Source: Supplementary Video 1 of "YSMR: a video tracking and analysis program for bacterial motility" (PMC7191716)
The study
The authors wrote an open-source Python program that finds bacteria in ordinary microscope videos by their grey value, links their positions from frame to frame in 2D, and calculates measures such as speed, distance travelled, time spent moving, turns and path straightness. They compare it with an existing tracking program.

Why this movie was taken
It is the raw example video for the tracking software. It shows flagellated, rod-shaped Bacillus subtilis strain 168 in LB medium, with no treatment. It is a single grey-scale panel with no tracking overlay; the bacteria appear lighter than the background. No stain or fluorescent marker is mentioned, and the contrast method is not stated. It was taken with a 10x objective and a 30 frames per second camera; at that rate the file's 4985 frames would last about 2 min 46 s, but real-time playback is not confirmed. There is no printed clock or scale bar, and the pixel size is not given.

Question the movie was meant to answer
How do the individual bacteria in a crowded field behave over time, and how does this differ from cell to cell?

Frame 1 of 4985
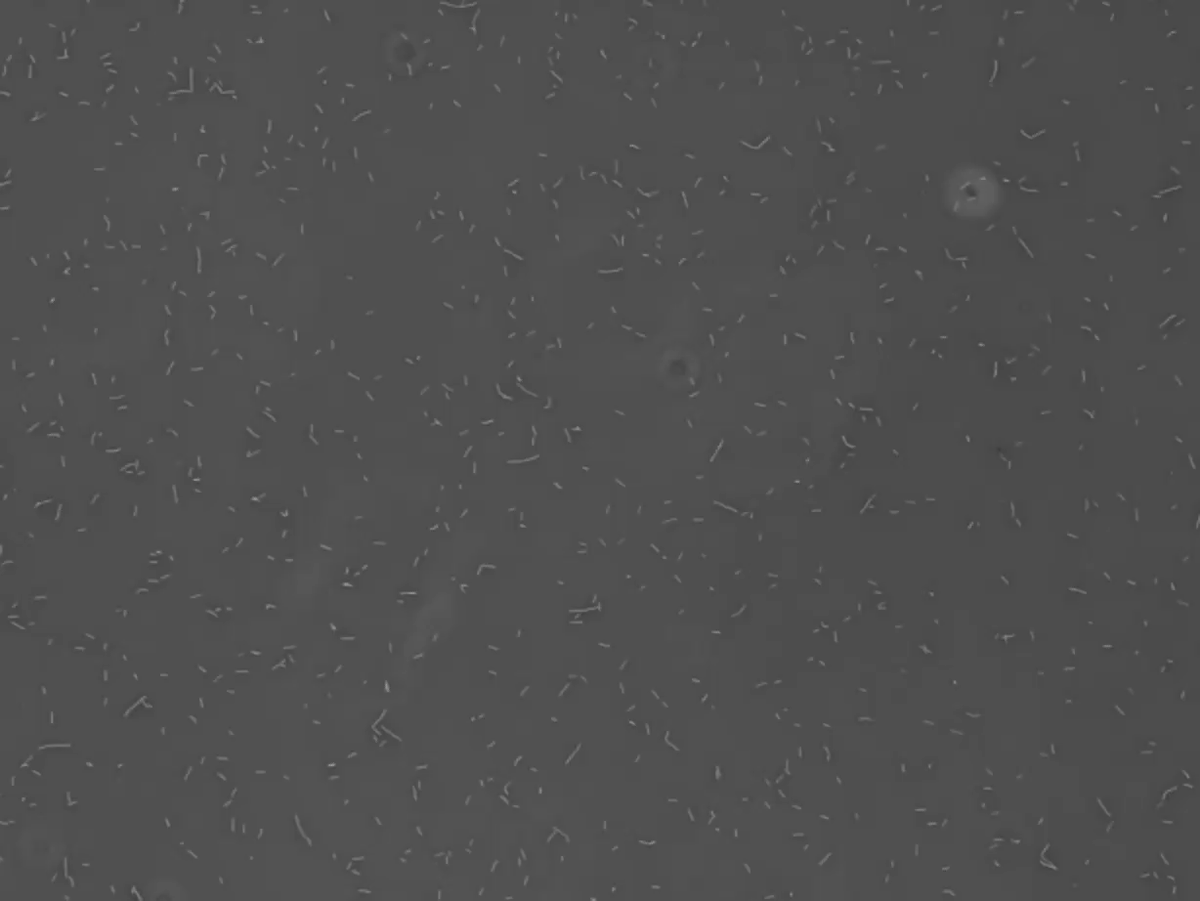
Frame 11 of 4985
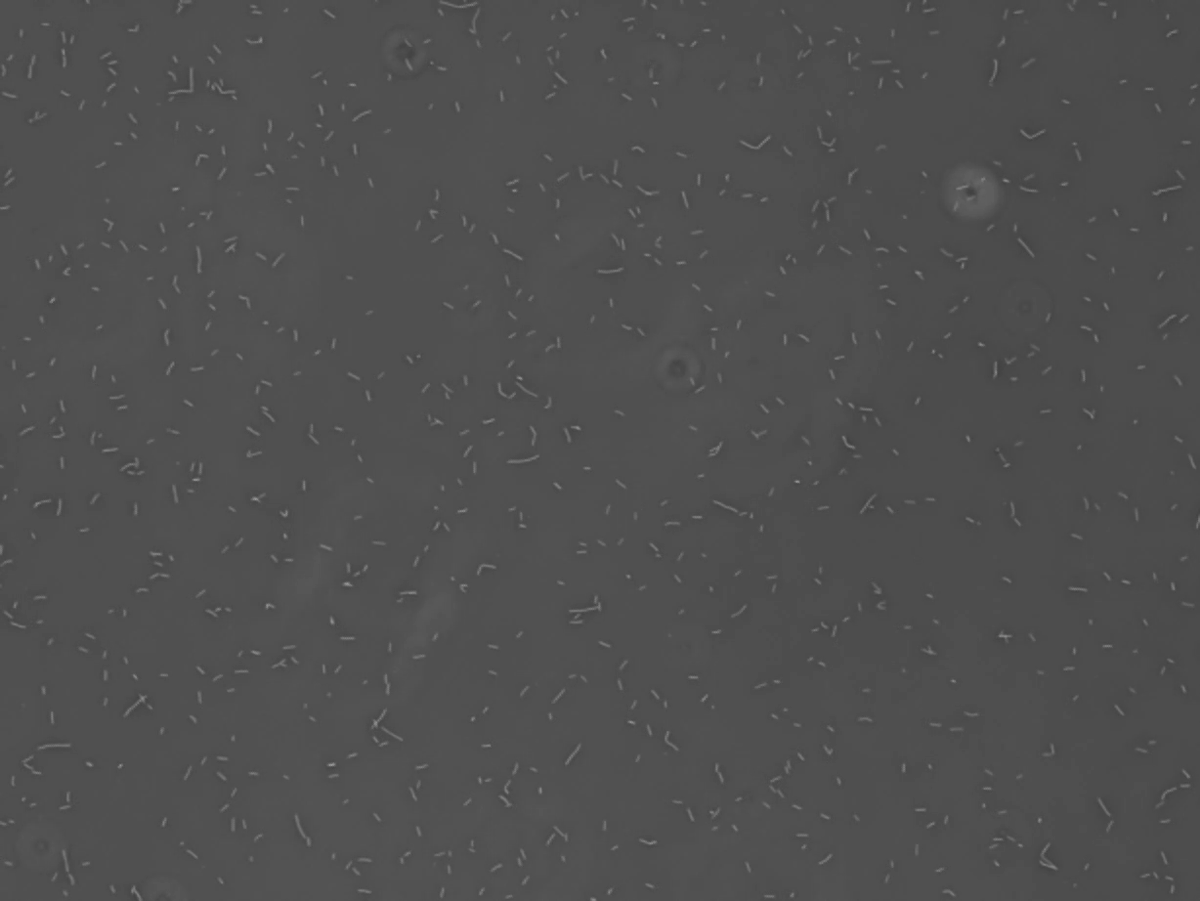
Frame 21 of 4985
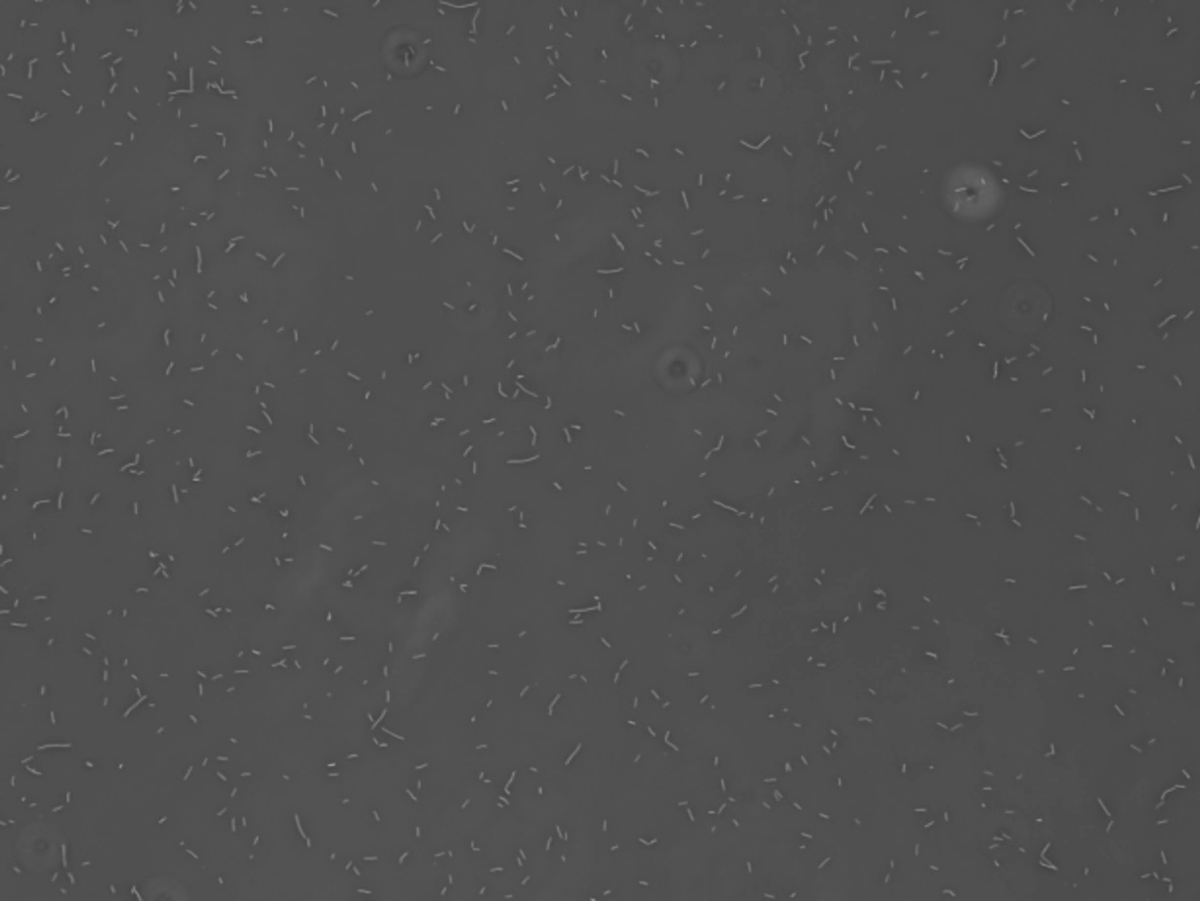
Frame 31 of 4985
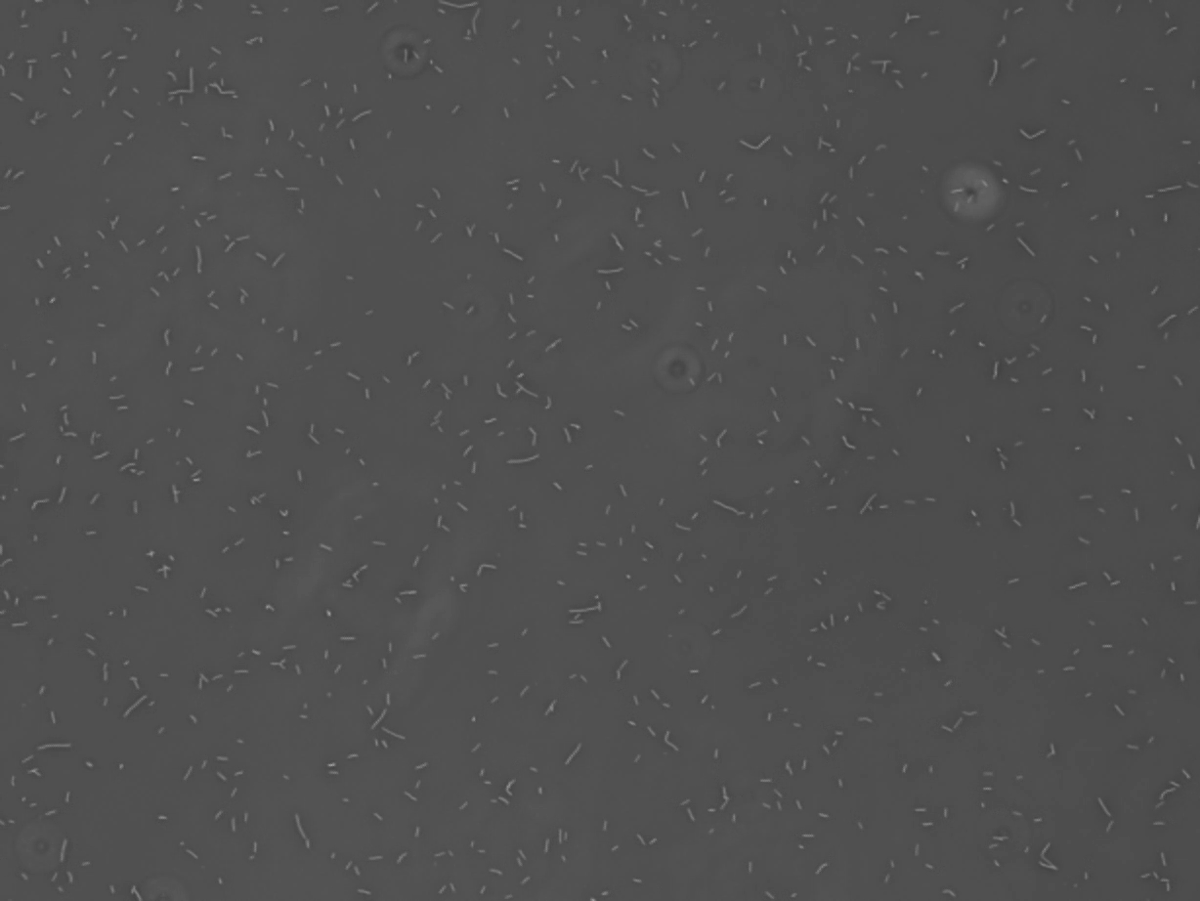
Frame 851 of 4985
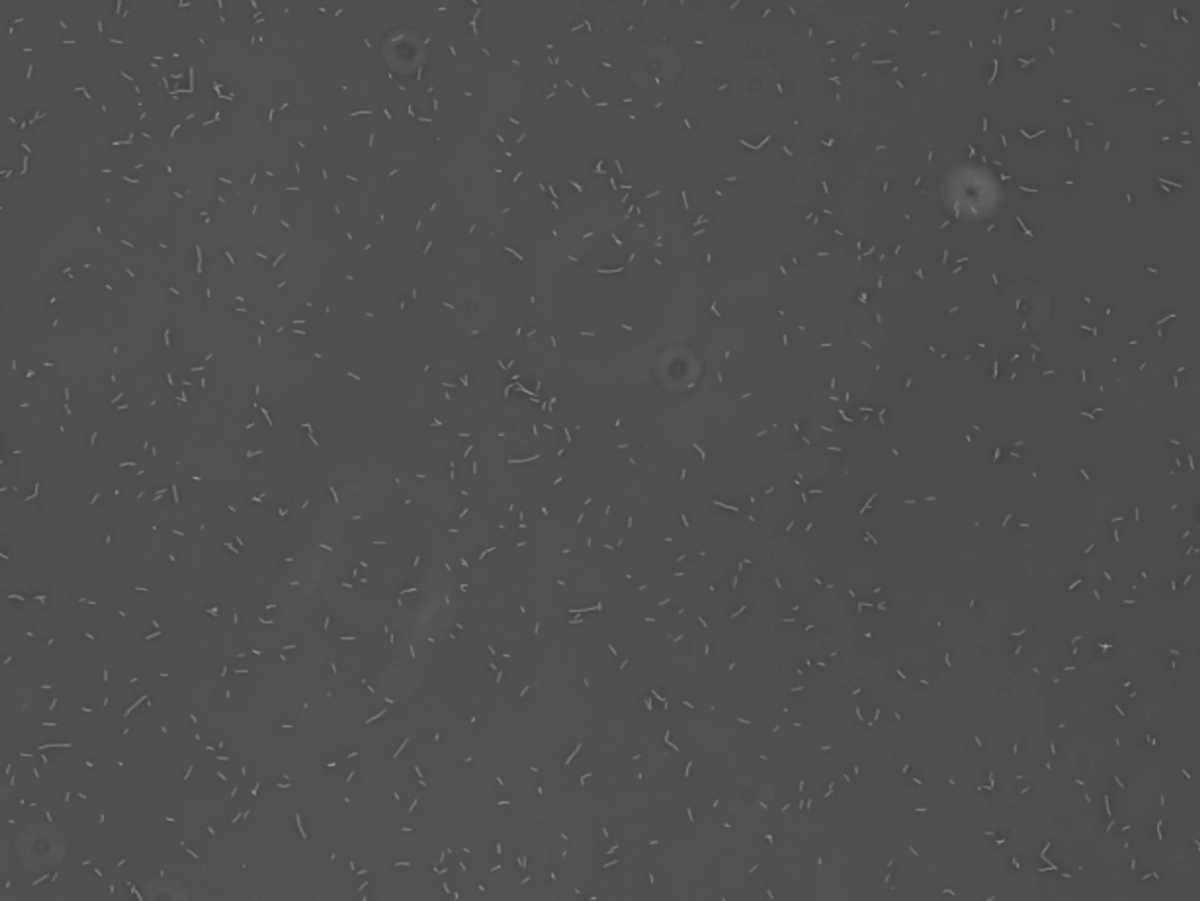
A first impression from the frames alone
A rod sweeps round in one sense, slowly and regularly, for over a minute and then stops. Seen: the kymograph shows a row of short marks with the same slant, about 6 to 7 s apart at 30 fps, ending near frame 2150. The notes count roughly fifty places where short rods turn in one sense on the spot for ten seconds or more. Known: a cell tethered by a flagellum turns with its motor and is expected to reverse when the motor switches; tethered bacteria usually turn much faster than this. Inference: such slow turning without reversal suggests something other than a plain tether. It could be a rod pinned at one pole and pushed sideways by its free flagella, a weakly powered motor, or strong drag from the glass. The stop could be loss of power, full adhesion, or the rod leaving.

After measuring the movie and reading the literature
Stuck bacteria spin slowly, direction linked to brightness
In one movie 113 of 447 stuck Bacillus sites turned slowly on the spot, mostly in one net direction, and dimmer rods tended to turn counter-clockwise while brighter ones tended to turn clockwise, a link also found in circling swimmers that may reflect two facing glass walls.

The tests that would settle the cause (a focus series, flagellar labelling, motility mutants) cannot be run on this one movie, so what follows about mechanism is inference.

The first reader saw like-slanted marks at the right edge. They are real: ten dim tips enter the last pixel columns between frames 163 and 2170, each moving down the same 8 pixels, 5.4 to 11.7 s apart. With the pivot just outside the frame, this is one rod turning counter-clockwise in the image. It is not shown to 'stop': some 36 frames later a rod emerges at the same pixels and moves inward, and the sweeps never return. Release or displacement is likelier than arrest.

The behaviour is common here. Of 447 confined sites, 113 made at least 1.5 net turns and 81 at least three, typically a turn in 13 s. Net sense is lasting: repeat tracks agree 50 times in 51, and coarser sampling keeps it in 113 of 113. But 'without reversal' holds for only 59 of 113, and turn counts of faster rods are approximate because of the 0.3 s sampling. A strict random-walk score excludes Brownian rotation in 79 of 113.

The added fact is that sense goes with brightness. The dimmest fifth turn counter-clockwise in 91% of cases, the brightest in 26%. The link survives position controls and removal of poorly sampled tracks, and 146 strongly turning swimmers share it, including 128 far from any spinner. It is a tendency: one cut-off sorts 84 of 113. Within 47 rods that turned both ways brightness did not change with sense, so it marks the rod or its place.

The reading I favour, at about 0.65, is two facing solid walls at different focus. Pushers circle clockwise seen from the fluid, so facing walls look opposite. Against it, brightness is not cleanly bimodal and image width does not differ. Because spinners share the sense of circlers of like brightness, they may be bodies stuck to the wall and pushed by free flagella; a filament tether with a counter-clockwise motor should turn the other way. I put that at 0.5. Rods pinned near the pole and the middle behave alike.

The paper neither reports nor plots this. The nearest opened paper describes flagella-driven spinning of attached P. aeruginosa; wall-set circling is also known. What is left as new is their apparent combination in untreated B. subtilis.

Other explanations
1. Different passing cells: unlikely at the edge rod (ten same-place, same-direction dim tips, peak 20-26); full tracks elsewhere exclude it. <0.05.
2. Brownian rotation: random-walk score above 3 in 79 of 113, so not excluded for up to 34 weaker or shorter cases; rods with tens of turns of one sense exclude it. As a general account <0.03.
3. Filament tether, CCW motor: opposite sense to circlers on the same wall (inference). Slowness does not discriminate, since fast tethers are undersampled. About 0.2.
4. Filament tether, mainly CW motor: fits the sense, but CCW drives swimming (established knowledge). About 0.1.
5. One wall, brightness tagging body tilt that depends on motor direction: brightness did not change on reversal within 47 rods, and circling swimmers share the link. About 0.1.
6. A lasting cell property other than wall, such as shape or a lopsided flagellar set, giving both brightness and sense: length does not differ (p=0.81), shared link with swimmers is unexplained. About 0.1.
7. Fluid vortices: no sign correlation between neighbours (5 pairs under 30 px, 18 at 30-60, 43 at 60-100). <0.05.
8. Aliasing: can distort speed and perhaps sense in the 36 of 113 tracks with many large steps; the 77 cleaner tracks keep the link (AUC 0.75). As a full account <0.05.
9. Uneven lighting: brightness barely depends on position (rho -0.13, 0.07) and the link survives tile permutation and a regression on position, length and rate. <0.05.

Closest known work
NEAREST: PMC6759568 (opened), P. aeruginosa: 10-13% of attached cells spin by flagella, none in the stator mutant, explained as a flagellum fixed to the surface. Same: flagella-driven spinning on glass. Differs: species, tether account; no link of sense to wall or brightness in the passages read.
PMC6855561 (opened): antibody-tethered P. aeruginosa; spinning, reversals, most stop within 5-15 min. Differs: deliberate filament tether.
PMC7834020 (opened): H. pylori; near-wall circling sense reports motor direction, CW for pushers seen from the fluid. Same chirality rule. Differs: free swimmers.
PMC4438609 (opened): simulated circling; sense depends on wall slip. Differs: no adhesion.
PMC3963450 (opened): B. subtilis; flagella tethered with antibody raise degU transcription. Differs: signalling; no spin sense in the passages read.
PMC5155295 (opened): CW and CCW curved P. aeruginosa paths near surfaces. Differs: free swimmers.
PMC8755817 (opened) and PMC7595845 (opened): no pinned spinning in the passages read.
LEFT AS NEW: in untreated B. subtilis, the sense of 113 slow stuck spinners goes with image brightness, as in circling swimmers. Ten searches; much tethering literature lies outside this collection.

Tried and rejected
Against or null: transverse width does not differ with sense (AUC 0.47); brightness is not cleanly bimodal; held-out cut-offs give only 61-72%; 0.6 s sampling keeps turn counts within 10% in only 63 of 113; random-walk score below 3 in 34 of 113; an earlier drift score used single-step noise, which is too lenient, and is replaced. All swimmers pooled: weak link (rho -0.09, n=2713); moderate turners weak (AUC 0.56, n=529) and straight ones none (0.50, n=895). Sites turning less than 0.3 turn: AUC 0.58, n=197. Rod length against sense (p=0.81) or rate (rho -0.10, p=0.38), spatial clustering of sense: none. Rate differs little between senses (0.064, 0.065 rev/s). Excess of CW over CCW in the 81: not significant (48 to 33, p=0.12). The brightness link was found while exploring, so p-values are exploratory. No duplicated frames.

